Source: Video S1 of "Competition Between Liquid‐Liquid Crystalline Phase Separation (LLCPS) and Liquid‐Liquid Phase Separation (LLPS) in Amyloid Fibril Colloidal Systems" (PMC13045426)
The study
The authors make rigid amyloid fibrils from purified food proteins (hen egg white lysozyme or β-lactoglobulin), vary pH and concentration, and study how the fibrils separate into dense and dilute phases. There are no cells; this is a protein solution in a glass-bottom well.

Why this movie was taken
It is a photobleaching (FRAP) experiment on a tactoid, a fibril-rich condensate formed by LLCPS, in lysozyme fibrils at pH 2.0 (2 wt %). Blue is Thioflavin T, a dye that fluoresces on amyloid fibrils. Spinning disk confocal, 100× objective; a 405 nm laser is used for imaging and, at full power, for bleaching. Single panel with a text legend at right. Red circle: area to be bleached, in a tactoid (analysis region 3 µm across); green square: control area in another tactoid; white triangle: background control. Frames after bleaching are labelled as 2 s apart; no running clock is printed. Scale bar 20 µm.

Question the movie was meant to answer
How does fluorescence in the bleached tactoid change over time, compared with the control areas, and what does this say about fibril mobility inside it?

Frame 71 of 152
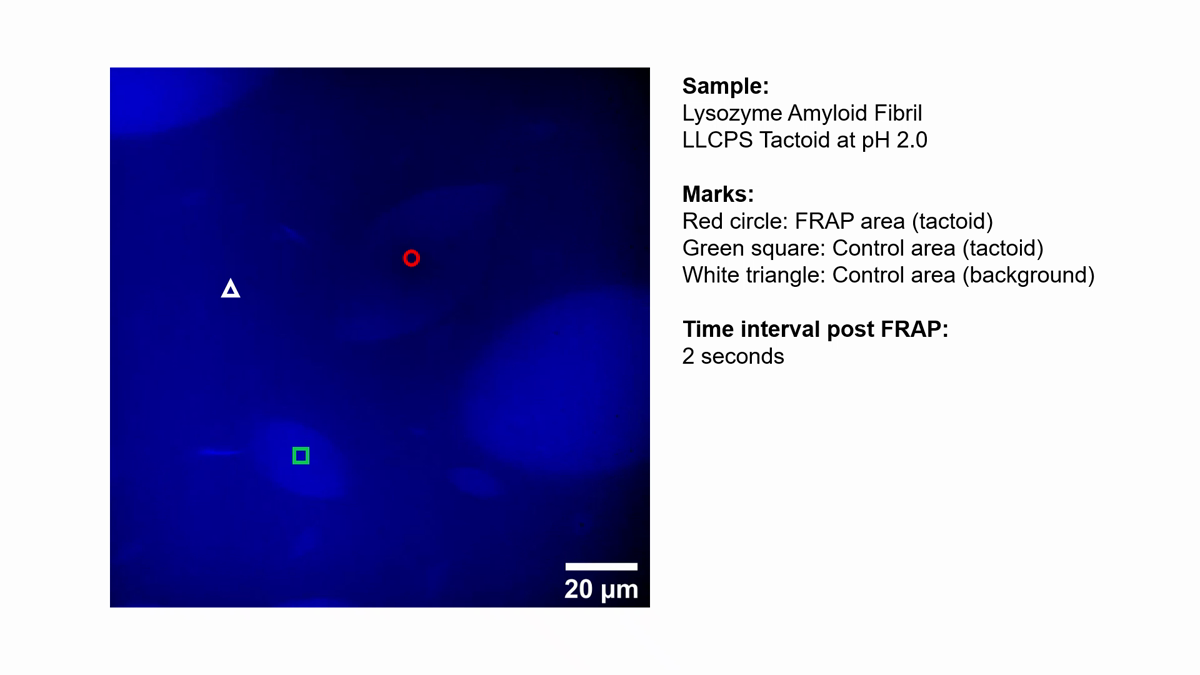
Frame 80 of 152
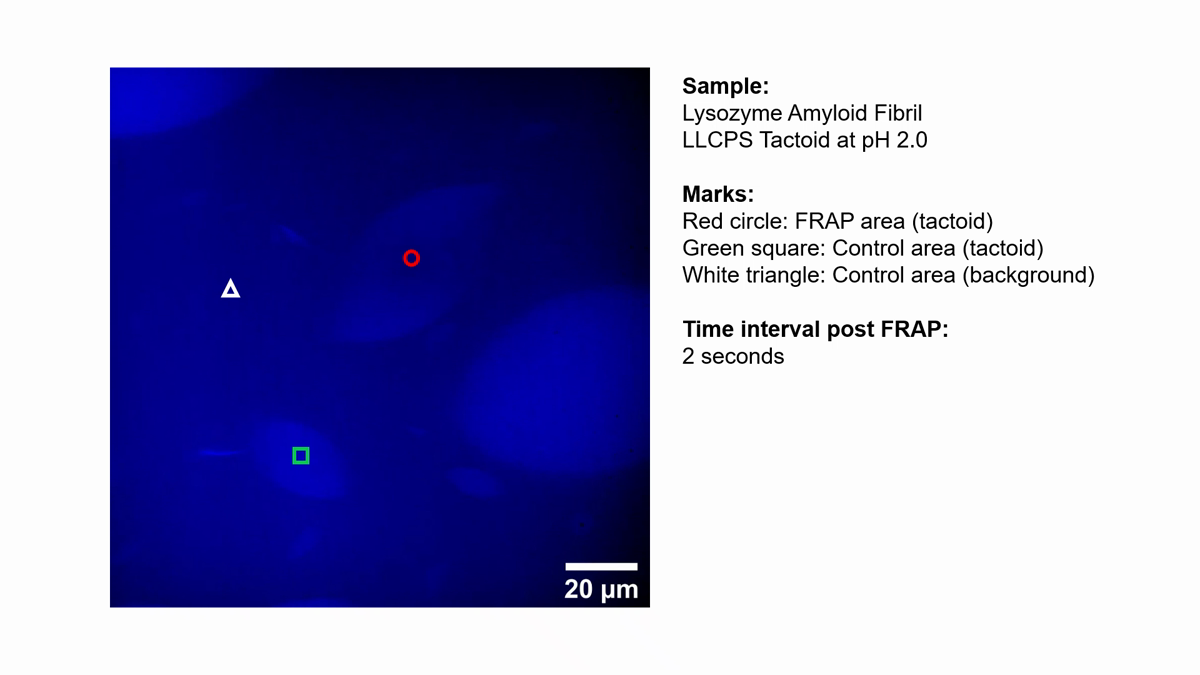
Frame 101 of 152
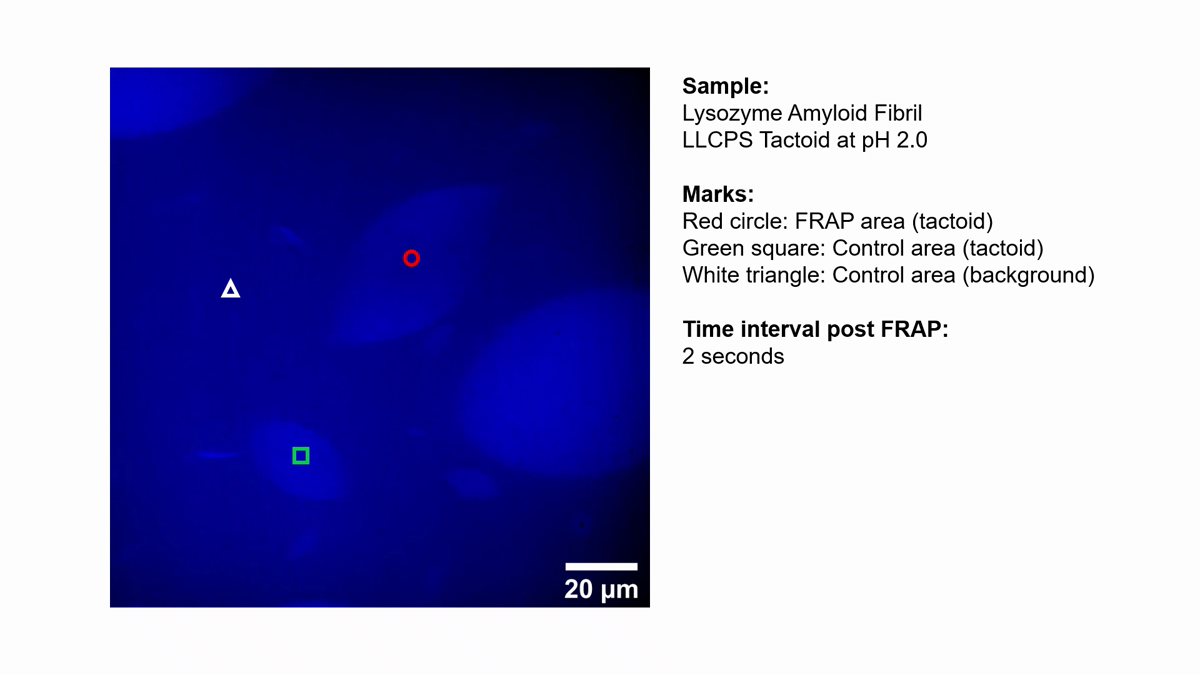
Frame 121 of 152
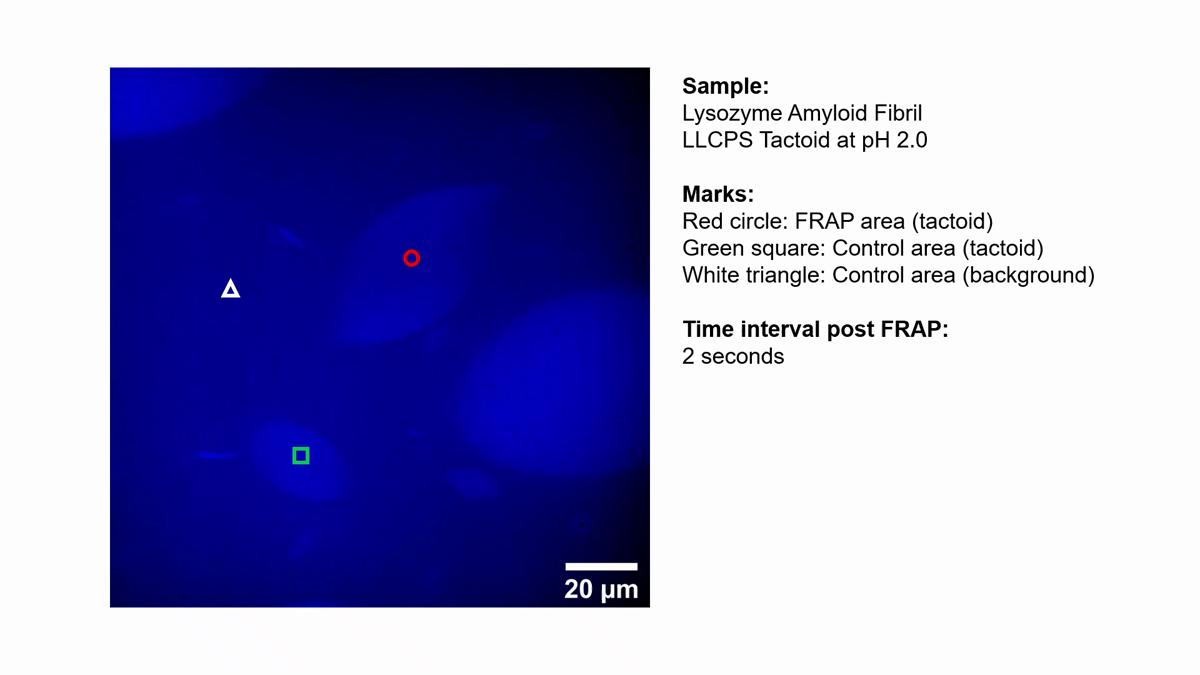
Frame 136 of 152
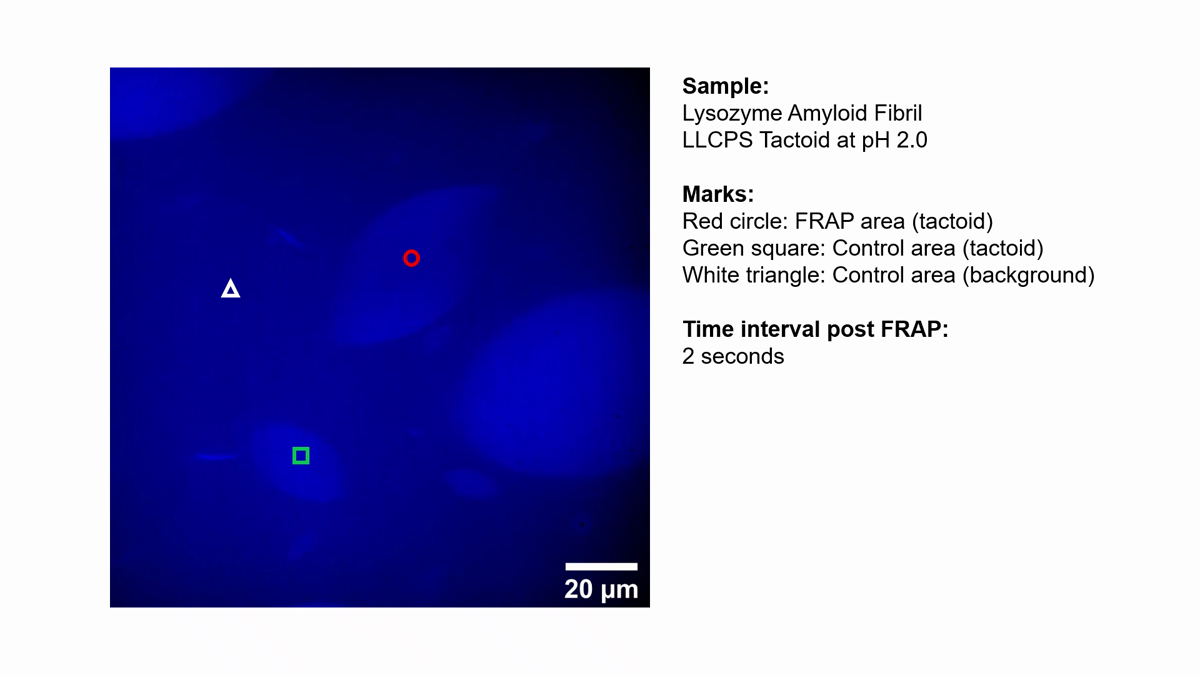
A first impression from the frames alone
Recovery keeps one pace across both phases and with distance, as if set by a local dye process rather than by fibril transport. Seen: after the pulse the whole dark zone brightens together, with no bright front moving in from the tactoid edge or tips. The notes put the half-time at about 3 to 4 s at the target, flanks, tips and dilute phase. Established: recovery limited by sideways diffusion slows with distance from unbleached material, and in an aligned rod phase it should differ along and across the axis and between phases. Inference: Thioflavin T binding exchange, supply of dye from above and below, or dark-state recovery sets the clock, so this FRAP curve mainly reports the dye. Fibrils could be nearly immobile and the curve would look the same.

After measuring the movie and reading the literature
Bleaching recovery is too fast for fibril movement
In the one droplet filmed at pH 2, bleaching a 3 µm spot darkened a zone about 70 µm across, in both the droplet and the surrounding fluid, and most of it came back with a half-time of about 4 seconds, faster than fibrils should be able to move that far, so the curve probably reports the small dye instead.

First, what is missing. This is 1 bleach event in 1 tactoid, and the tests that would settle the cause (covalently labelled fibrils, several bleach sizes, z-stacks) cannot be run on it.

The movie bleaches a 3 µm circle inside a nematic droplet of lysozyme fibrils stained with Thioflavin T, a dye that binds amyloid reversibly. The authors read the returning light as fibril motion; the first reader suspected a local dye process.

Only 16 post-bleach images are real, 2 s apart. The bleach is a smooth bowl with a half-deficit radius of about 36 µm, crossing the tactoid edge with at most a 0.03 step in ratio, mostly explained by the bowl's slope. It is not just haze: the contrast of the tactoid edge fell to about a third and returned with half-time 3.2 s.

Inside 35-40 µm the half-time is 3.6-4.2 s in centre, flanks, tips and dilute phase, along and across the axis. That part is right. Farther out it is wrong: 5.7 s at 45-50 µm, 7.3 s at 55-60 µm, and the share of recovery done by 2 s falls from 0.345 to 0.038. A local clock injected into the same pipeline stays flat or rises. Delayed recovery in the outer ring is what sideways spread of a broad bowl gives, and such spread also gives a nearly even rate inside, so even pace is not evidence against diffusion.

No simple model fits well. Pure lateral spread reproduces the outer lag (D about 215 µm²/s) but refills the centre too early; a local or vertical term fits the first 10 s better. The large neighbour is slower, and a shallow central pit halves only in 12.5 s. So there is more than one clock, and the mix is unsettled.

What stands, as inference from measured size and time, is that fibrils are too slow. At the paper's 3.3 µm²/s, spreading over 36 µm takes about 98 s. The published 0.12 µm²/s follows from the drawn radius; I get 0.098-0.117 with it, and about 60 µm²/s with the measured radius. The background control lies inside the darkened field and recovers too. In Figure 2C, 5 of 6 tactoids start below zero; at pH 8, 0 of 5 do.

The pH 8 movie does not repeat the wide zone (about 8-9 µm); concentration and structure differ, so it is a contrast, not a control.

The nearest paper opened, PMC9105003, already says effective and nominal bleach radius differ. New here is only this case and its bearing on one published number.

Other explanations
1. Strictly local clock (binding exchange or dark-state return), the first reader's main reading. For: near-uniform half-time to 35-40 µm; better fit in the first 10 s. Against: lag at 45-60 µm; predicted first step 0.021 at 50-60 µm, data 0.007; injection control flat. As sole cause about 10%; as contributor about 40%.
2. Vertical dye supply. For: acts like a local term in one plane and helps the early fit. Against: cannot alone give the outer lag. No z data. As contributor about 60%.
3. Fibril diffusion (the paper). For: D_app 0.12 is near the slow DLS value 0.3 µm²/s; the slow pit could hold fibril motion (about 25%). Against: agreement depends on ω=1.5 µm; dilute phase recovers alike. About 8% as the main clock.
4. Local heating or haze. Against: heat leaves tens of µm in well under a second (established knowledge); edge contrast is truly lost and regained. About 4%; part of the wide background could still be out-of-focus light.
5. Video or display-scaling artefact. Repeats and loop removed; offset can bend ratios at the dim right edge but should not give a lag in 11-12 sectors. About 5%.

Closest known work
Nearest: PMC9105003 (opened), a review stating that the effective bleach radius often differs from the nominal one because dye diffuses during bleaching. Same principle; not amyloid. What is left as new is only its application here: in this movie the zone is about 24 times the ROI radius and the published D_app rests on the ROI radius.
PMC13045426 (opened): the source; same recovery read as fibril diffusion.
PMC4936743 (opened): bleach size must be varied to show Brownian control; membranes.
PMC6451077 (opened): diffusion during bleaching biases FRAP; advises pixel-based fitting.
PMC8580480 (opened): spatial FRAP theory for condensates; labelled components, not a mobile dye.
PMC12723734 (opened): cites Spehar 2018 for transient ThT binding to amyloid; no ThT FRAP passage found. Spehar itself (PMC6428420) was not available.
PMC12783262 (opened): laser remodelling of amyloid tactoids; no FRAP passage found.
Title/abstract searches for ThT FRAP on fibrils or tactoids returned nothing with this result; full texts outside the open collection were not searched.

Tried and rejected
Exponential fits beyond 45 µm hit their bounds (tau 13-59 s), so raw half-times were used. A far-corner reference made the deficit seem to narrow with time, which counts against simple lateral spread, but that corner itself fades (0.855 to 0.779), so the narrowing was not used either way. A check gave no output and a check gave NaN in the diffusion fits; replaced by a check. Half-time anisotropy not found; the initial deficit is deeper across than along the axis, possibly from edge darkness or drift. Per-sector edge contrast is negative in 6 of 12 sectors just after bleaching because the bowl slope outweighs weak edges, so the mean over sectors (-0.01) was not used; whole-edge and strongest-edge values were. Video S2 time base is unclear (label 0.2 s; about 39-40 post-bleach images; Figure 5D runs about 45 s), so its rate was not used.

